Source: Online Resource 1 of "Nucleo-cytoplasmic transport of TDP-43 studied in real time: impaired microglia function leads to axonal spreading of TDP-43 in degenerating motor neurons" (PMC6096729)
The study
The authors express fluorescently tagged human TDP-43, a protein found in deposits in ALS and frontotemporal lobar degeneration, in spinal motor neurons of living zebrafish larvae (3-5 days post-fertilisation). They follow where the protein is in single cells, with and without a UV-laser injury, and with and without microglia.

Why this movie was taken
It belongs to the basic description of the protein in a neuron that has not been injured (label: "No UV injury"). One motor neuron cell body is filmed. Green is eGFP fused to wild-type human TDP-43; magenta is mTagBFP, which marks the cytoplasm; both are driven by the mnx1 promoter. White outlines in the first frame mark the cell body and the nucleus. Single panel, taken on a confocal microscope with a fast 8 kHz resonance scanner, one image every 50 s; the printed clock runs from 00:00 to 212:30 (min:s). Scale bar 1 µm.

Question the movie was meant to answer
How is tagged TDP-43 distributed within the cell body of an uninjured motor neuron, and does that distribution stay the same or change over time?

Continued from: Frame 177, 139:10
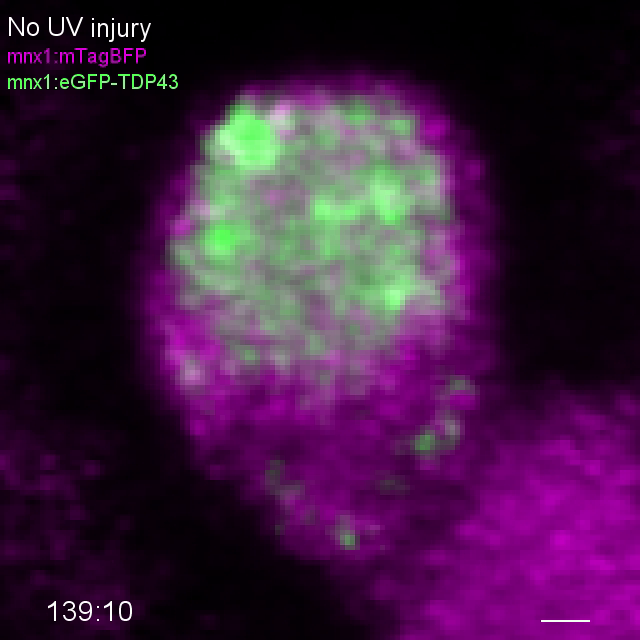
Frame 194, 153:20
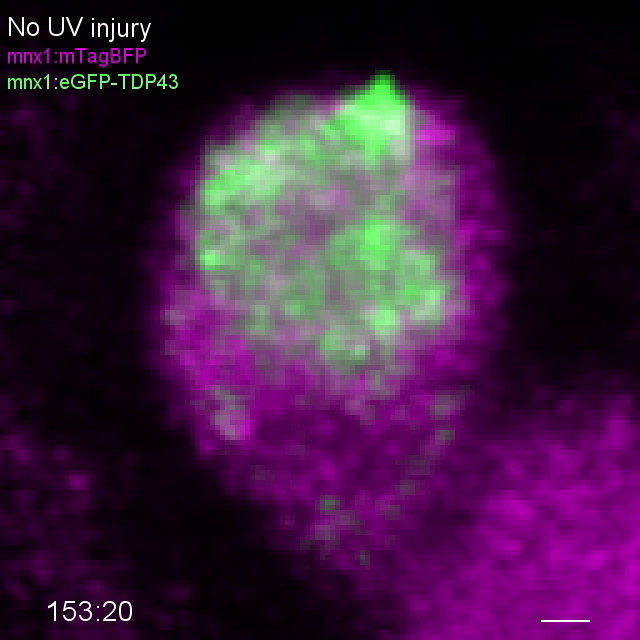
The neuron keeps turning its nucleus clockwise, carrying the dominant TDP-43 body about 60 degrees along the rim. The body advances until 144:10, slips back slightly at 145:50, then travels on past the pole opposite the taper. It widens at 141:40, stretches inward to about 2 µm at 148:20, and is pointed by 150:50-153:20, its tip reaching nearly to the cell edge. Surface tension would round a free droplet, so something is probably deforming it, perhaps an envelope pulled or pressed outward at that spot. It stays attached to the nuclear mass.

Elsewhere, a broad depleted centre is evident by 141:40, and at 150:50 a body of about 1.5 µm sits in the interior. Their return weakens my ripening idea and favours nuclear tilt. TDP-43 also outlines a ring about 1.4 µm across at 150:50, a patch by 153:20; in other cells TDP-43 can form hollow condensates, but one frame cannot establish that.

Specks again line the taper's edge facing the neighbour, so a recurring cytoplasmic structure is likely, without evident nuclear loss.

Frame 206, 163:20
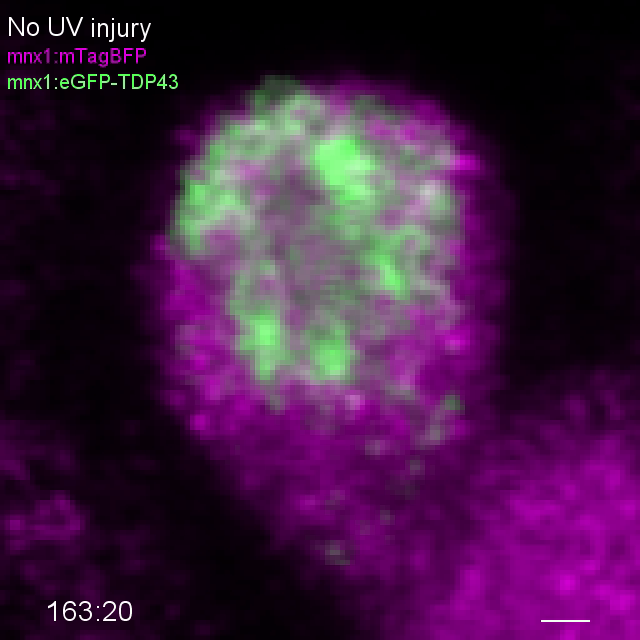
The neuron's dominant TDP-43 body relaxes from its pointed shape into a round one, about 1.3 µm across, within 100 s (155:00), and its tip withdraws from the cell edge. Such rapid recovery suits a deformable condensate released from a brief pull or pressure, although a change of section could contribute.

The nucleus turns clockwise by about 20 degrees until 156:40, then the dominant body returns counterclockwise, fastest after 160:00. By 163:20 it is elongated and about 1 µm inside the rim. The interior body moves toward the taper, but does not return with it and fades by 161:40. Two smaller bodies facing the taper are prominent at 163:20, beside a broad depleted channel. Tilt exposing another section is likelier than pure spin, though local recondensation is possible.

Specks retrace the curved line beside the neighbour through 156:40, then thin for a few minutes. This repeated course supports a real cytoplasmic structure. Despite the dip, the line averages more than ten times its signal in the first half hour, so material is slowly building up there, although faint signal cut off by the display exaggerates the ratio. TDP-43 remains overwhelmingly nuclear.

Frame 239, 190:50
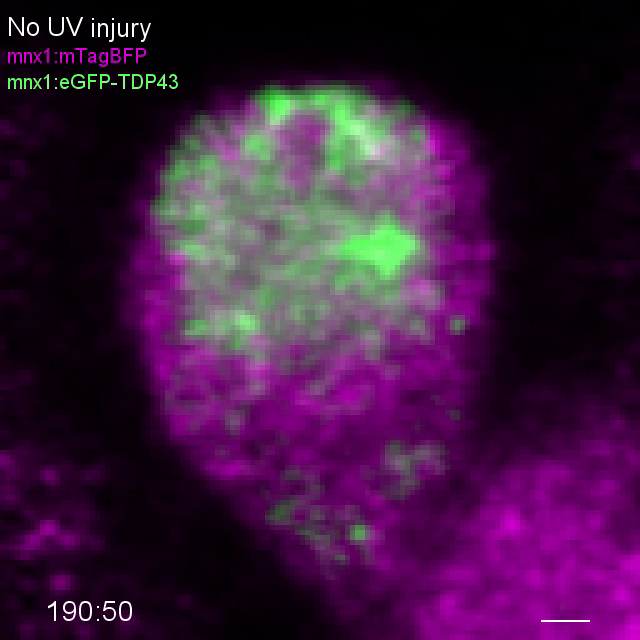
The neuron now carries its dominant TDP-43 body through the nuclear interior instead of along the rim. The body can be followed without a gap from its place near the pole opposite the taper: between 163:20 and 167:30 it swings clockwise to the nuclear side nearest the neighbouring cell, so it is the same body and not a new one. It then moves about 1.5 µm to the nuclear centre by 177:30, and mostly back outward by 181:40, while the cell body keeps its orientation. A nucleus rolling about an axis within the optical plane would do this, though the body may also shift relative to chromatin.

The body is compact in the centre, about 1.0 by 1.3 µm, but angular and drawn to a point inward by 190:50, so local tethering or flow probably shapes it.

Specks now persist in two clusters, beside the neighbour and at the taper's end, from 167:30 to 190:50, and keep their pattern from frame to frame. They brighten clearly over the interval, while the middle of the taper stays dim and the neighbour dark. This suits TDP-43 collecting at a stable structure near the cell margin, but autofluorescent lysosomes remain possible. The nuclear signal has dimmed by about 15% since the start, which bleaching could explain.

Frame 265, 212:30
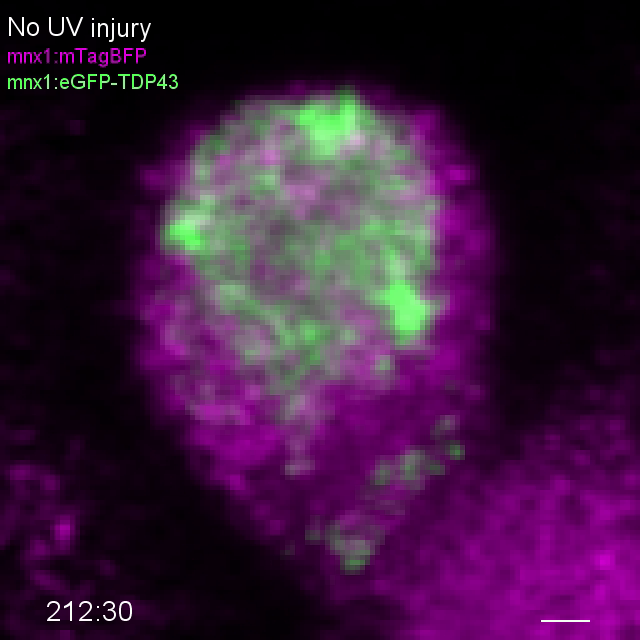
The neuron ends the film with most of its tagged TDP-43 still in the nucleus, its distribution there still changing, and more signal in the cytoplasm than at the start. The dominant body, the same one throughout this interval, shifts about 1.4 µm inward and toward the taper by 198:20, returns by 201:40, then reaches the rim by 209:10. Meanwhile it goes from pointed to compact, enlarges irregularly at 205:00 and elongates at the rim, remaining deformable without dispersing. Nuclear rocking or tilt could carry it, but between 209:10 and 212:30 the rim body opposite moves nearly 1 µm counterclockwise while the dominant body ends almost where it began, so rigid rotation cannot be the whole explanation. A body at the pole opposite the taper becomes prominent by 212:30, through condensation, clustering or tilt.

Cytoplasmic specks dim at 198:20, then retrace the same line beside the neighbour and around the taper's end. Along that line the signal has risen from almost nothing to roughly a fifth of the nuclear average, while the middle of the taper and the neighbouring cell stay dark. Either a small TDP-43 pool is gathering at a marginal structure or autofluorescence is building there, perhaps from prolonged imaging. The nucleus has lost about 15% of its signal, no more than bleaching might cause.

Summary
This spinal motor neuron holds its tagged human TDP-43 mainly in the nucleus, as a weaker mesh with depleted pockets and a few denser bodies 1-2.5 µm across. In other cells, import and RNA-bound assembly keep it there by limiting passive exit [PMC10931518]. The nucleus turns while the cell body keeps its orientation: counterclockwise to about 14:10, clockwise to 27:30, back counterclockwise to about 45:00, then mostly clockwise with reversals, more than one full turn by 167:30. It also rolls. Opposing motor pulls on the envelope are a probable cause. TDP-43 bodies ride along but also stretch, round up, touch and separate. One contact lasts from 16:40 for over six minutes; a body seems to split around 49:10-50:00, and four become two by 55:00. One large body, formed by 16:40, can probably be followed to the end: it crosses the nuclear interior between 85:00 and 94:10, dominates by 139:10 and is at the rim at 212:30. Cytoplasmic puncta are sparse early, then slowly build up along the margin of the taper from about 70:00, most strongly after 167:30.

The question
The movie answers this clearly for the main location and partly for change over time. Tagged TDP-43 is predominantly nuclear and unevenly distributed there in every frame shown again (00:00, 27:30, 60:00, 139:10, 212:30). That preference is stable, but the pattern within the nucleus is not: two bodies face the taper at 27:30, three large ones are present at 60:00, one dominates at 139:10 and the rim bodies differ again at 212:30. Much of this is persisting bodies being carried by a turning, rolling nucleus; a single optical section cannot show how much is true redistribution. The plane itself probably shifted at 26:40-27:30. The cytoplasm does change: signal along the taper's margin goes from nearly none to about a fifth of the nuclear average, in this cell and not its neighbour, although the display hides faint signal and so exaggerates the rise. Nuclear signal falls about 15%, which bleaching could explain. In an injured neuron filmed in the same study, by contrast, TDP-43 fills the cytoplasm diffusely and shows up in the axon. This is one cell.

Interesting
The nucleus turns and rolls, with reversals within minutes. In migrating granule neurons, kinesin-1 rotates the nucleus and nesprin-2 loss reduces rotation [PMC11310688]. I am sure of rotation, fairly sure of roll, but not of the cause here. Fast volumetric imaging with labelled histone and lamin, plus motor or nesprin disruption, would test it.

TDP-43 bodies deform and recover, for example becoming round within 100 s at 155:00, and one seems to last over three hours, yet neighbours often fail to merge. They may be liquid-like condensates held apart by chromatin, which slows coalescence in models of nucleoli [PMC8613291]. I am moderately confident of deformability and unsure of tethering. FRAP, half-bleaching, RNA-binding mutants and a chromatin label would help.

Puncta build up along the taper's edge beside the neighbouring cell and at its end, notably at 139:10 and 212:30, while the middle of the taper stays dim. They could be TDP-43 gathering at granules or organelles, or autofluorescent lysosomes, and imaging stress or focus could contribute. I am confident that the signal rises there, but not of its identity. Larvae with eGFP alone or without eGFP, lysosome and stress-granule markers, and lower light doses would distinguish these.

